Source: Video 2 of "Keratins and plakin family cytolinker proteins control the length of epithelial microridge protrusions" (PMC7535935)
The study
The authors image periderm cells, the outermost epidermal layer, in living, anaesthetised zebrafish. They study microridges, long, narrow, actin-filled protrusions arranged in maze-like patterns on the apical cell surface, and related small finger-like protrusions called pegs. They ask what keratins, F-actin and the linker proteins periplakin (Ppl) and envoplakin do in microridges.

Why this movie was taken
To follow Ppl and actin with fine time resolution. Dividing cells were chosen because microridge formation happens at a predictable time around division. Confocal time-lapse starting immediately after cytokinesis; the related figure gives 24 hours post-fertilization. No mutation or drug is mentioned. Cells express Ppl-GFP (from a BAC) and Lifeact-mRuby (F-actin). Three panels: left, Ppl alone; middle, merge (Ppl green, actin magenta); right, actin alone. Single-channel panels are inverted, so dark means bright signal. A wide view (scale bar 10 µm) is followed by a magnified view (1 µm). Clock in minutes:seconds, upper left, from 00:00 in the first frame to 22:00 in the last.

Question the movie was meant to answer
How are Ppl and F-actin arranged relative to each other at the cell surface after division, and how does each change over time?

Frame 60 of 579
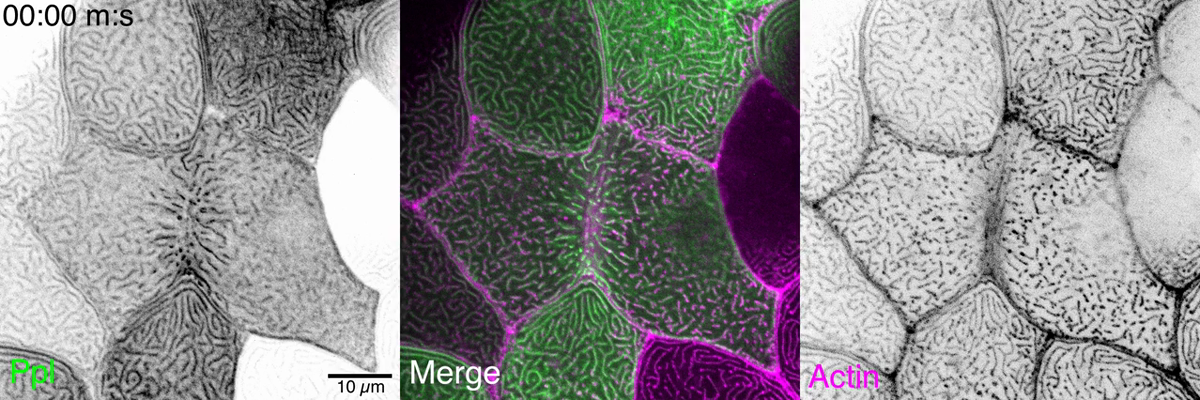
The periderm is the skin's outermost sheet, and each cell folds its apical membrane into microridges held up by F-actin. Periplakin is a plakin, a family that ties membrane and cytoskeleton to keratin filaments, so it could couple a ridge's actin to keratin. Work on this tissue indicates that ridges form when finger-like pegs coalesce, and that they break up during mitosis and re-form afterward. A just-divided pair therefore lets the authors ask whether Ppl and actin assemble together and which of them is the more stable.

Cytokinesis has just ended, and the two central daughters meet at a new, actin-rich border. Their surfaces carry mostly short actin rods and dots, probably pegs and ridge fragments, whereas non-dividing neighbours keep long, winding ridges in which Ppl and actin largely coincide. Ppl in the daughters is fainter and more diffuse, except beside the new border, where Ppl-rich strands run roughly perpendicular to it on both sides. Furrow ingression probably drew the cortex and ridge remnants into this alignment, though new assembly there is possible. Older borders and cell corners are rich in actin. Ppl-GFP level varies between cells, and a few show almost none, probably from mosaic expression, so Ppl amounts are best compared within a cell.

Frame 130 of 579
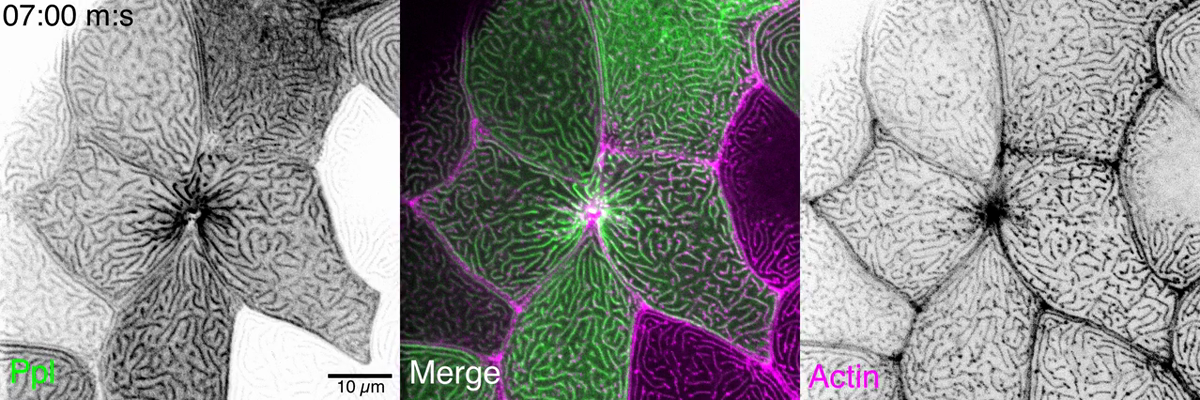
The daughters' shared border is contracting toward a point while both daughters shrink at their apical surface and rebuild ridges. The border shortens to less than half its length, mostly within five minutes, and its actin condenses into a dense focus. The neighbours at its two ends are drawn in: the lower one by about 7 µm into a sharpening tip, and the opposite one's corner by about 4.5 µm. Each daughter's apical area falls by about a fifth by 06:00. Persisting actomyosin contraction probably drives this, so the pulling did not end with cytokinesis. The actin-rich focus has a Ppl-poor core, ringed by strong Ppl strands that now radiate like spokes. The lower neighbour's ridges move inward with its tip, favouring traction as the source of the alignment. Summed Ppl over each daughter stays nearly constant, so its brightening is mostly crowding onto a smaller surface.

Farther out, Ppl sharpens from haze into longer, winding strands while actin dots and rods lengthen along the same paths, so neither clearly leads. Actin is patchier than Ppl, but so it is in the non-dividing neighbours, and this is therefore not special to assembly. The right daughter's initially blank patch is probably a focus effect, because the adjoining part of the non-dividing cell beside it is blank too and also starts to fill in. Work on this tissue links apical contraction to peg coalescence (PMC10238495); contraction here may also crowd fragments together.

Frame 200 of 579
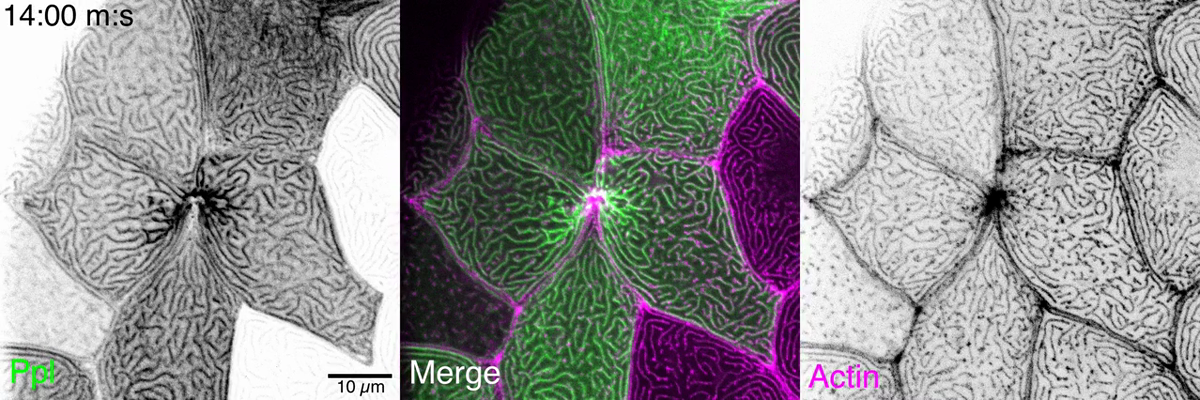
The daughters have passed from pulling inward to reorganizing their ridges. Their border contracts little further and their apical area stops falling, but the actin focus shifts about 2 µm along the border, away from the lower neighbour's tip and up against the opposite neighbour's corner. Contractile actin is probably concentrating at that end. The straight Ppl spokes beside the border become thicker, bent and partly joined. Cortex crowded toward the focus, or easing tension, could buckle them, with fusion adding to their thickness. The lower neighbour keeps its drawn-out tip and converging ridges, so the site has not relaxed.

Farther out, ridges lengthen along the right daughter's outer borders in Ppl and actin together, while its interior actin turns more dotted by 10:00 and partly re-forms into rods by 14:00. The continuity of its actin does not rise overall, so there is no sign here of actin catching up with a pattern that Ppl laid down first.

The lower-left neighbour does the reverse: from about 08:00 its ridges break into scattered actin dots, almost completely by 13:00, and its faint Ppl strands blur into haze. It is probably entering mitosis, because periderm ridges become short and punctate before the furrow appears (PMC4309568), but no chromosome marker confirms this.

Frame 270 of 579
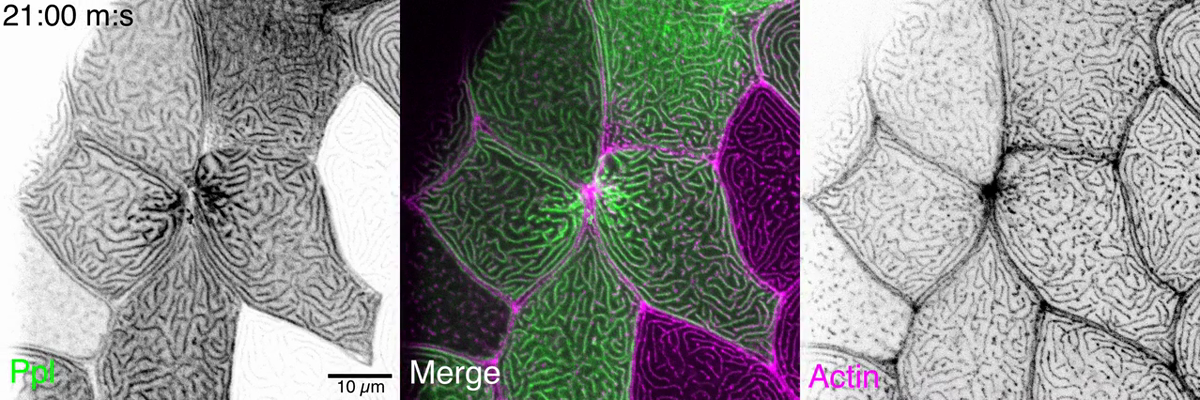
The actin focus at the division site is being dismantled, though the tissue springs back little. The focus shrinks from a broad knot to a core about a third smaller and settles against the neighbour at one end of the daughters' border, leaving a thin Ppl-poor seam between their Ppl-rich clusters. The lower neighbour's tip draws back by less than 1 µm, late in this interval, and the daughters' apical area does not recover. Contractile actin is probably being released as the new junction matures while the shape it imposed is held, although Lifeact cannot show myosin activity. The thick Ppl strands stay beside the seam but split into shorter, spread pieces, so part of their earlier crowding was probably compression rather than permanent fusion.

Away from the site, the daughters' ridges change course more than they grow. Many Ppl strands now sweep along the left daughter's lower border, but they are on average no longer than at 14:00. Actin follows similar paths, and in the right daughter many short rods and dots remain among longer lines; it is patchier than Ppl, as it also is in the non-dividing neighbours.

The lower-left neighbour still has no ridges and its Ppl stays hazy, but its actin dots become more numerous. In other periderm divisions dots reappear while the furrow forms (PMC4309568); no furrow is visible here, so a mitotic state remains likely but unconfirmed.

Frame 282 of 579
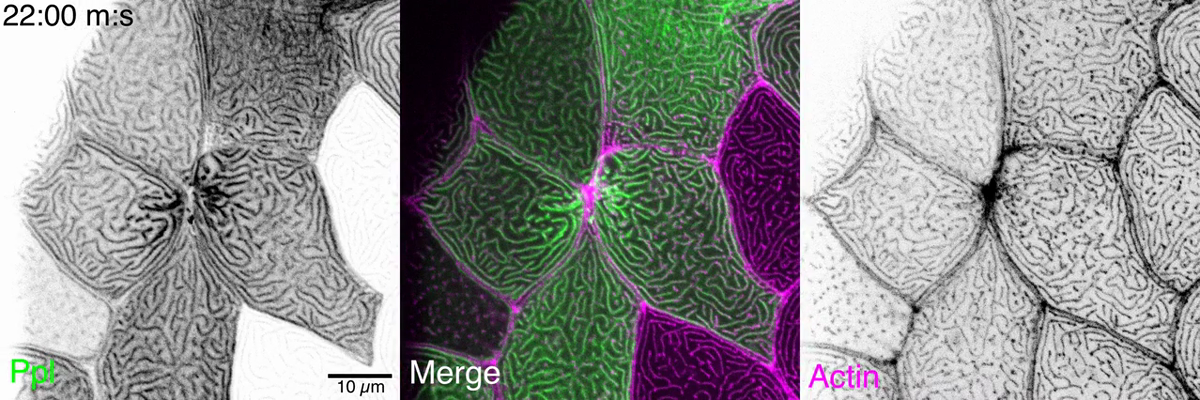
The daughters keep their ridge layout over this single minute while the actin within it continues to remodel. Most Ppl strands, including the thick clusters flanking the new border and the winding ones farther out, can be matched to their earlier positions with only slight bends. In the right daughter, actin dots and rods shift more: some line up or join into longer curves toward its far end, while its centre stays fragmented. Ppl therefore looks steadier than actin at this timescale, as expected if it helps hold a ridge's path while filaments turn over. The non-dividing neighbours show the same difference, so it is a general property of ridges at this age rather than of assembly, and the noisier actin signal exaggerates it.

At the division site, the actin focus is slightly more elongated along the border but not smaller, so this step gives no clear evidence of further relaxation. The lower-left neighbour still shows only actin dots and hazy Ppl, so its ridges have not begun to re-form.

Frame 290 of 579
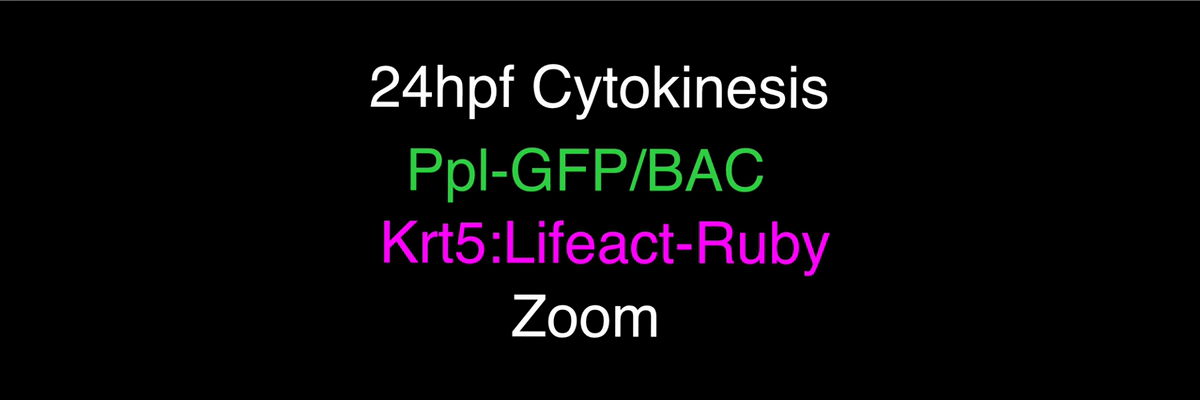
No cells are visible here: a title card separates the wide view, which ended at 22:00, from the magnified one, so it adds no evidence about the daughters' ridges.

The card does clarify the two reporters. Ppl-GFP comes from a BAC, which usually carries a gene's own regulatory DNA, so the tagged periplakin is probably made under near-native control, though its level can still differ between cells. Lifeact-Ruby is driven by the keratin 5 promoter, which is active in epidermal cells. It binds F-actin, so it shows where filaments are but not whether myosin is pulling on them.

The wide view leaves one question for higher magnification: whether a continuous Ppl strand really spans gaps between separate actin rods and holds its path as they join or break. That would support Ppl as a steadier scaffold. If both signals break and move together, the bridging idea weakens.

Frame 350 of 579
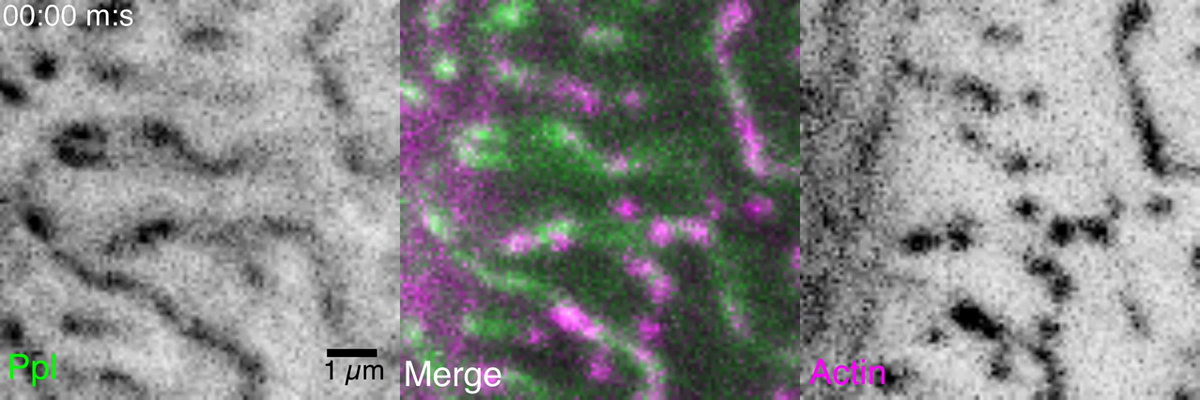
Periplakin already spans gaps between separate actin pieces just after division. The magnified clip restarts at 00:00, so this is the early state again in finer detail, not a later stage. One Ppl strand several micrometres long runs unbroken past the stretches of it that carry a thick actin rod and smaller pieces. Another faintly connects two pairs of actin dots about 2 µm apart. This supports the bridging idea: Ppl probably links neighbouring pegs or ridge fragments along a path that actin only partly fills, perhaps through keratin, which is not labelled here.

The match is incomplete in both directions. Some Ppl, including a small ring, has little distinct actin, while several actin dots sit beside or away from any clear Ppl strand and may be pegs not yet joined to one. Toward the far right, actin forms a continuous line with only faint Ppl, so Ppl is not always the more complete partner. Whether Ppl strands guide later actin joining, or are remnants of older ridges, needs the following minutes.

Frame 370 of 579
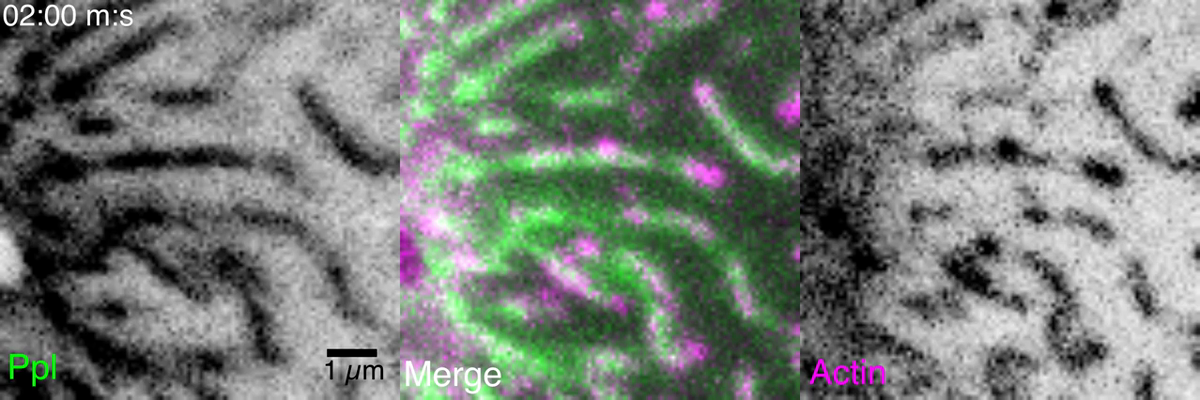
Contraction beside the division site is drawing periplakin fragments together, and they fuse and sometimes swap partners. An actin focus enters at the edge of this region by 01:00, and a Ppl-poor core is visible there by 02:00 as strands gather and align toward it. The ring and the short strand beside it flatten into one nearly continuous strand several micrometres long. The long oblique strand does not stay intact: it meets the arched one, then its outer half separates while its inner part appears joined to the arch. Ppl paths can therefore be rewired within minutes, so they are not a fixed scaffold.

Along the arch, Ppl spans changing actin: dots lengthen into thinner segments, but gaps remain. Elsewhere Ppl strengthens on the far ridge, where actin was already continuous, and beside actin clumps that become a winding line. Ppl probably also accumulates on existing actin, so neither partner always leads, although a focus change could add to its overall brightening.

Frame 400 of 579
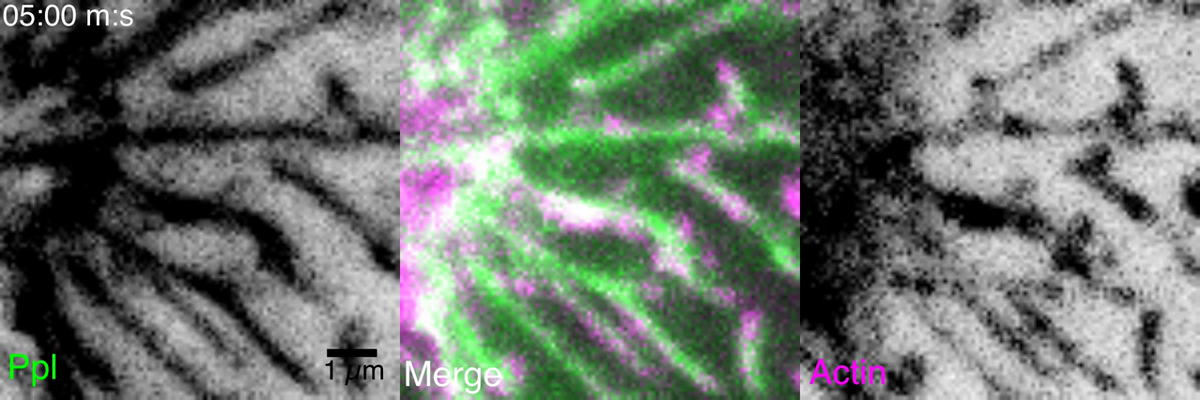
Contraction keeps pulling the daughter's cortex toward the division site, and periplakin strands straighten into spokes around it. Parallel strands come into line below the focus, and the Ppl-poor core narrows as Ppl crowds around it. This fits ongoing traction, with nearby cortex dragged along.

Strands also keep exchanging partners. By 03:00 the arch has split: its inner half appears joined to the winding ridge, making one thick, curved strand, while its outer half stands alone. By 04:00 the long strand above has closed the gap to the far ridge, leaving that ridge's outer part as a side branch. Tension probably brings ends together and breaks weak links.

The detached outer half gives the clearest test of bridging so far. Its separate actin pieces become a continuous line by 03:00, then actin gathers at its inner end and shortens to a thick rod by 05:00, while Ppl remains an unbroken strand beyond it. Ppl can therefore outlast local actin loss for a minute or so, though its own junctions rewire just as quickly.

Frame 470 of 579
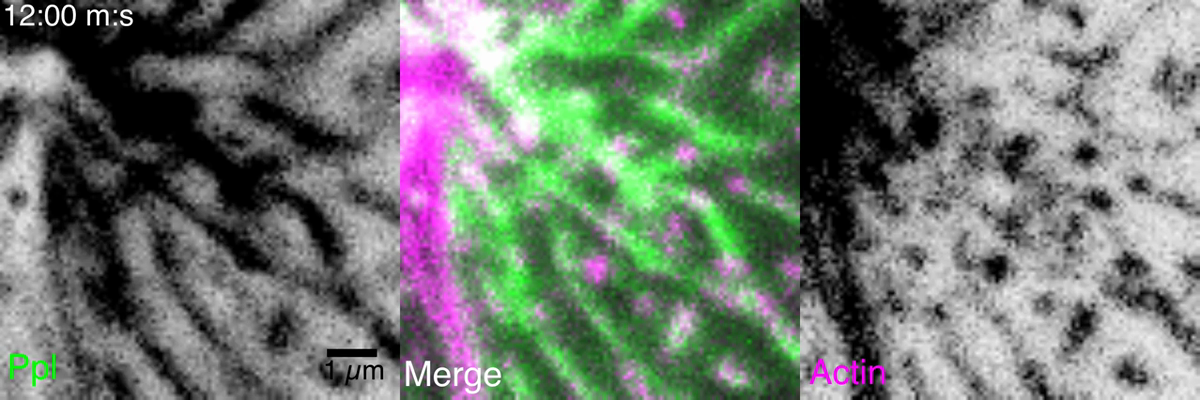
Thick actin along the daughter's ridges breaks up while periplakin keeps continuous paths. The thick rod on the curved strand fades by 06:00-07:00 and leaves a compact dot by 09:00, when the strand's outer arc carries almost no actin; a faint, thin line is back by 10:00. Ppl stays unbroken along that arc throughout, so it outlasts local actin loss by about a minute, as expected if filaments turn over within a plakin-supported ridge. Elsewhere actin alternates between forms: thin lines run along several spokes at 09:00-11:00, and most actin looks punctate at 12:00. One noisy frame does not show lasting dispersal. This crowded patch is also where the two signals match least; farther out in the same daughter nearly all Ppl paths carry some actin.

Continued traction packs the spokes' inner ends into a dense Ppl mass by 07:00-08:00, beside an actin-rich, Ppl-poor band, probably a cell border. The mass then opens into separate strands and patches, suggesting local easing or redistribution of tension. Ppl still rewires: the long straight strand loses its outer course by 08:00-09:00, and a thicker strand there bends into new connections by 10:00.

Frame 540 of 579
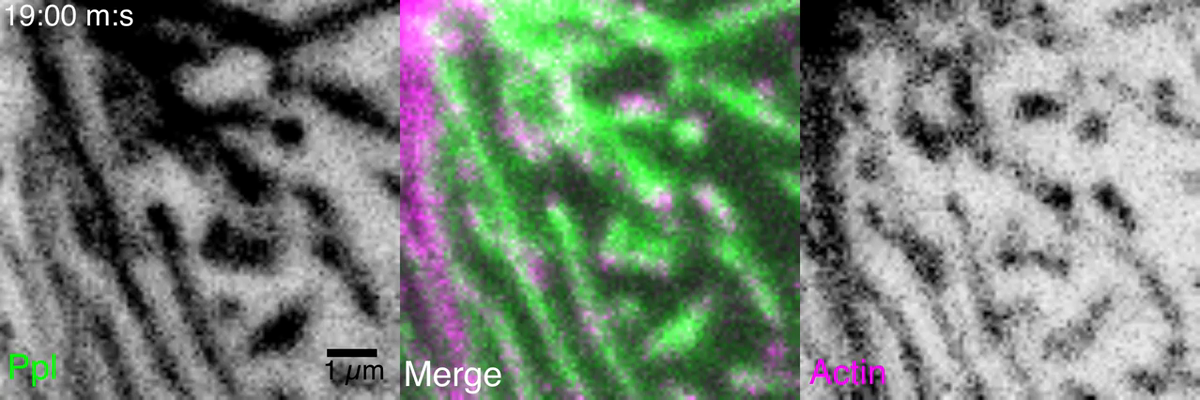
The daughter's crowded cortex is sorting into separate ridges as the pull on it stops growing. The dense Ppl mass opens into distinct strands, and by 16:00-19:00 several near the border run long and nearly parallel to it as its broad, actin-rich, Ppl-poor band recedes. In the wide view the actin focus shrinks over these minutes while the lower neighbour's tip stays drawn in, so tension has probably only begun to ease.

Actin traces these paths intermittently. Thin lines appear beside some Ppl strands by 13:00, come and go, and by 19:00 trace several of them, as expected if filaments reassemble on a Ppl-marked course, although noise may hide thin filaments in some frames.

Ppl still rewires. A hooked strand leaves a compact patch by 15:00, which persists, carrying short actin rods. Strands join by 15:00 into one long curve, which holds until 17:00, but by 19:00 both Ppl and actin are interrupted along it. Ppl can therefore outlast local actin changes without making a ridge permanent.

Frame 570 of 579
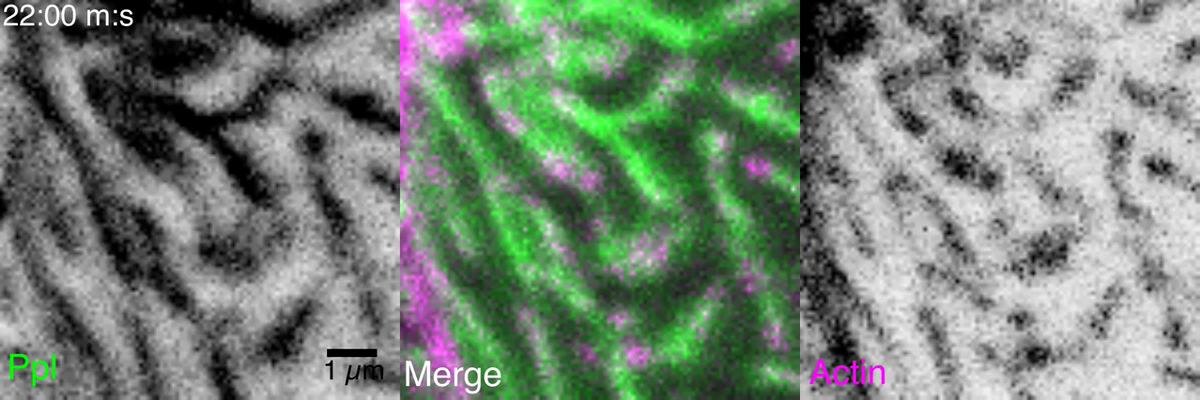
The daughter's surface is settling into ridges with steadier periplakin paths, while the actin within them still reorganizes from minute to minute. Near the new border, actin forms a nearly continuous hook by 20:00, condenses into a thick rod by 21:00 and is in separate pieces by 22:00, yet the Ppl-rich patch beside it persists. Thin actin lines along the border-parallel strands fade and partly return, although noise may exaggerate this. Filaments are probably turning over or being rearranged along a more durable plakin-marked course.

Ppl rewiring is slower now but continues. A side arm makes a clear Y-shaped junction with the far ridge by 21:00. A Ppl dot separates from the end of an arm by 20:00 and appears joined to the neighbouring strand by 22:00, with actin along it, so ridge ends can break off and change partners. The short oblique strand stays separate, but this alone does not mean assembly is unfinished: non-dividing 24-hour cells in another movie of this study also carry short, separate actin pieces. Overall, Ppl looks like a flexible connector that outlasts local actin changes, though testing whether ridges need it requires removing or altering it.

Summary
Periderm cells fold their apical surface into F-actin-filled microridges, and periplakin (Ppl) probably couples that actin to keratin. At 00:00 the new daughters carry mostly actin dots and short rods with diffuse Ppl, while non-dividing neighbours keep long ridges. By 07:00 the daughters' border has shrunk to less than half, with an actin-rich focus on it. The neighbours at both ends are drawn in, each daughter's apical area is down by about a fifth, and Ppl strands radiate from the focus. Persisting actomyosin contraction is the likely cause, though myosin was not imaged. Ridges sharpen in Ppl and actin together over these minutes. By 14:00 the strands beside the border bend and thicken, and the focus moves toward one end. By 21:00 it has shrunk, but the cells have barely sprung back. Close up, Ppl spans separate actin pieces at 00:00, gathers into spokes by 05:00, and sorts into separate strands by 19:00. Strands fuse, split and swap partners throughout, more slowly at the end, while actin along them joins, condenses and fragments.

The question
The movie answers this partly. The arrangement is fairly clear: Ppl and actin share paths, and Ppl is the more continuous partner. Non-dividing neighbours show the same difference, so it is not special to ridge assembly. The magnified patch, next to the focus, is where the two signals match least (frames 350-470); farther out nearly all Ppl paths carry some actin. Exceptions include actin dots off any Ppl strand and a continuous actin line with faint Ppl (frame 350). Over time, Ppl patterns persist longer than actin patterns in daughters and neighbours alike, and Ppl can stay unbroken while thick actin beside it is lost (frames 400-470). Ppl is not fixed: it rewires fastest during contraction (frames 350-400). Ppl does not visibly precede actin. The actin pattern matches Ppl a minute later slightly better than the reverse, which could reflect the order in which the channels were recorded. One division, one-minute sampling, actin noise and focus changes limit this. Need cannot be judged here, but in another movie of this study mutant cells given tail-less Ppl and envoplakin show mostly actin dots and short pieces, and those given full-length proteins show long ridges.

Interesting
1. The lower neighbour is drawn about 7 µm into a sharp tip, and the opposite neighbour's corner moves in too, carrying their ridges (frames 60-130). Division may reshape ridges in cells that are not dividing, by pulling through junctions. I am confident of the movement, less so of the force. Laser-cutting the focus or inhibiting myosin should reduce it.

2. Ppl becomes densest beside the division site, around a Ppl-poor, actin-rich core (frames 60-400). Crowding explains most of it: summed Ppl over each daughter changes by only about 5% while apical area falls by a fifth. Saturated pixels near the focus and focus changes leave room for some recruitment, which photoconvertible Ppl would reveal.

3. The lower-left neighbour loses its ridges between about 08:00 and 13:00, leaving actin dots and hazy Ppl; the dots become more numerous again by 21:00 (frames 140-282). Periderm ridges are known to become punctate before the furrow appears (PMC4309568), so this cell is probably entering mitosis, and Ppl paths may be taken apart then. The loss is clear, but mitosis is a guess. A histone marker would test it, and Cdk1 inhibition could test the control.

